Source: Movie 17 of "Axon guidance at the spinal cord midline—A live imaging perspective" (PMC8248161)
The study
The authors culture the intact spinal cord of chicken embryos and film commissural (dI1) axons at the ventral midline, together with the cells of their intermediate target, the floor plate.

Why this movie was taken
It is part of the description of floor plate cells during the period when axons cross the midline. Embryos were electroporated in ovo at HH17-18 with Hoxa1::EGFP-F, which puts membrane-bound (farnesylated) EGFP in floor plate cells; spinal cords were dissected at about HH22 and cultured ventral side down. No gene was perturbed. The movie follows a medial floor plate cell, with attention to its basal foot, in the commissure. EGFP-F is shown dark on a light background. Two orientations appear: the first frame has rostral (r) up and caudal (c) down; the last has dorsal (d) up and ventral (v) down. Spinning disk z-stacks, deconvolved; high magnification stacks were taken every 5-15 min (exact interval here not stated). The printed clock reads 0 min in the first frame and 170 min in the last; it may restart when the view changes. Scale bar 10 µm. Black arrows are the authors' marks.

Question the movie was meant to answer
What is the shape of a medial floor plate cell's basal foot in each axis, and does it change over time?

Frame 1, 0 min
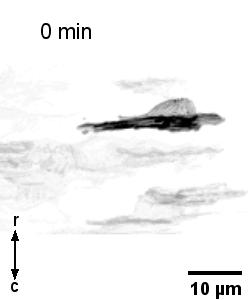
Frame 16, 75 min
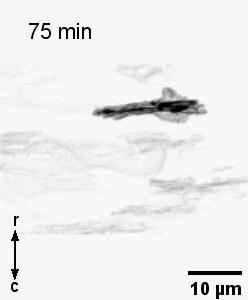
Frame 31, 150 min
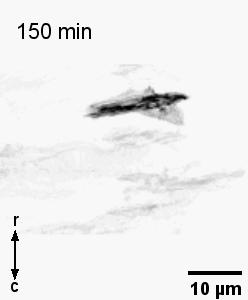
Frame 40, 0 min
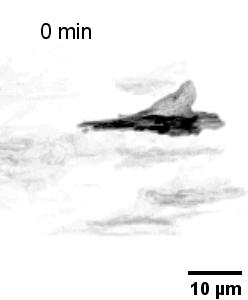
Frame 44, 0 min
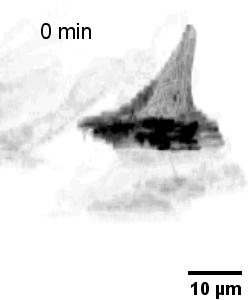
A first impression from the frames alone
The rounded caudal profile has a dense rim and a second curved contour inside it. Seen: at 95 min the profile is about 8 µm across, with a sharp outer rim and at least one curved inner line, where earlier flaps were plain and pale. Inference: the inner line may be the narrow process nested inside the swelling when viewed end-on, a folded wall, a cup-like ruffle, or plasma membrane around a nucleus or large vacuole. These predict different contents and depths, and the projection cannot separate them.

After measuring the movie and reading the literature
Brief swelling on a floor plate cell's stalk
In the one cell filmed, the ring-within-a-ring beside the foot is seen at a single time point and is a brief widening of the cell's stalk about 20 µm above the foot, whose two outlines most likely lie about 3 µm apart in depth and overlap because the stack was flattened; what fills the widening is unknown.

A medial floor plate cell stands on a foot in the commissure and sends a tapering process dorsally. The basal view looks almost along that process, so anything on it is laid beside the foot. The deciding tests, single z-planes and nuclear or fluid-phase labels, cannot be run here, and everything below is one event in one cell.

The drawn feature is real but brief. At 95 min a rim about 8.7 µm wide encloses a second curved line; two clear contours are found in that frame and in none of the other 14 frames between 70 and 140 min. Five minutes earlier the outline is an open C, five minutes later a single rim, and by 105 min a ragged flap. Earlier flaps were not plain: they carry concentric lines and equally dark edges.

The same movie shows the same time points from the side. From 85 to 105 min the profile's edge matches the widest level of the process in 5 of 5 pairs, mean error 0.4 px, against 4.0-6.4 px when the views are offset in time. A strict threshold weakens the longer series to 7 of 11. The profile therefore belongs to the process, about 20 µm above the foot at 95 min, assuming isotropic display.

The inner line matches an arc 2.4-3.7 µm below the rim's level (r=0.97). This favours two levels overlaid by projection. It is not proof: the shaft below matches at up to 0.87, and the rim's intensity profile fits rows 52 and 72 equally.

The underlying event is a transient widening, 5-9 SD above this cell's baseline at 85-100 min. Its peak shifts about 6 µm ventrally by 110 min, and it is near baseline by 115 min.

Its contents and cause are untested. I slightly prefer a membrane sheet or cup, perhaps draped over an unlabelled neighbour (40%), because the outline opens as a C, has a pale pocket and leaves no lasting rounded body. The cell's own nucleus is almost as likely (37%): nuclei of similar size wrapped in EGFP-F membrane lie just above the commissure in fixed tissue, and Movie 19 has a soma-like profile above a foot. A bleb, or movement during the z-scan, remain possible; the latter could alone explain a one-frame inner line.

The paper describes foot shape and protrusions and shows 40-55 min in Figure 11f, without this event. The nearest opened paper shows ramified, sheet-like floor plate processes. What remains new is one unreplicated moving swelling, so interest is modest.

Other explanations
Own soma/nucleus dipping into the imaged part of the process: 37%. For: about 8 µm size; closed outline at 95 min; ventral movement; a soma-like profile above a medial foot in Movie 19; nuclei of similar size in Movie 21. Against: open outline at 90 min; shaft back near baseline width by 115-130 min with no lasting rounded body, though the roughly 7 µm wide base could conceal one. Deciding test, a nuclear label, cannot be run.

Bleb or large vacuole: 14%. For: smooth rim, growth over about 15 min, crenellated collapse. Against: the band crosses the whole process and moves; C-shaped stage. Fluid-phase label not available.

Movement during the z-scan stitching the outline together: 9% as main cause. For: the double contour is in only 1 frame, and stepped z-lines are visible in the dorso-ventral view. Against: the widening spans at least four consecutive stacks above 5 SD. It could still explain the inner line by itself; single planes would decide.

Noise, duplicate or splice: under 1%; clocks and frames differ. Bleach correction (Methods) alters contrast but does not draw curves.

Narrow process nested end-on inside the swelling: not excluded. The shaft just below also matches the inner line (0.71-0.87), so the inner line may be where the narrower shaft joins the widening; nesting at one depth is disfavoured.

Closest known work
Nearest opened: PMC7775108 (passages). Membrane-labelled chick floor plate cells have a ramified, squid-like basal process with pillars larger left-right than rostro-caudally: same cell type and sheet-like form. The passages read describe form, not a travelling swelling. Left as new: one transient, ventrally moving widening in one cell.
PMC8248161 (source, passages): same movie; foot shape and protrusions only.
PMC8995095 (opened in passages): live lamellipodia-like lateral protrusions in chick spinal neuroepithelium; same tissue and kind of protrusion, but at apical endfeet.
PMC4309187 and PMC2791877 (search openings only; not opened): nuclear translocation in neuroepithelial cells, relevant to the nucleus rival.

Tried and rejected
Profile as a flap of the foot: rejected by the time-matched views with a shifted-time control. Earlier flaps as featureless: rejected. Double contour across frames 19-21: rejected, 1 frame only. Locating the rim from its intensity profile: inconclusive, rows 52 and 72 tie. Speed fits over 80-110 min (0.21 µm/min from width, 0.02 from density) disagree, so only displacement is given. Z-step periodicity was lost to output truncation and is not used. Movies 22 and 23 show feet, not isolated shafts. Searches on floor plate dynamics, radial fibre swellings and blebbing gave no match.

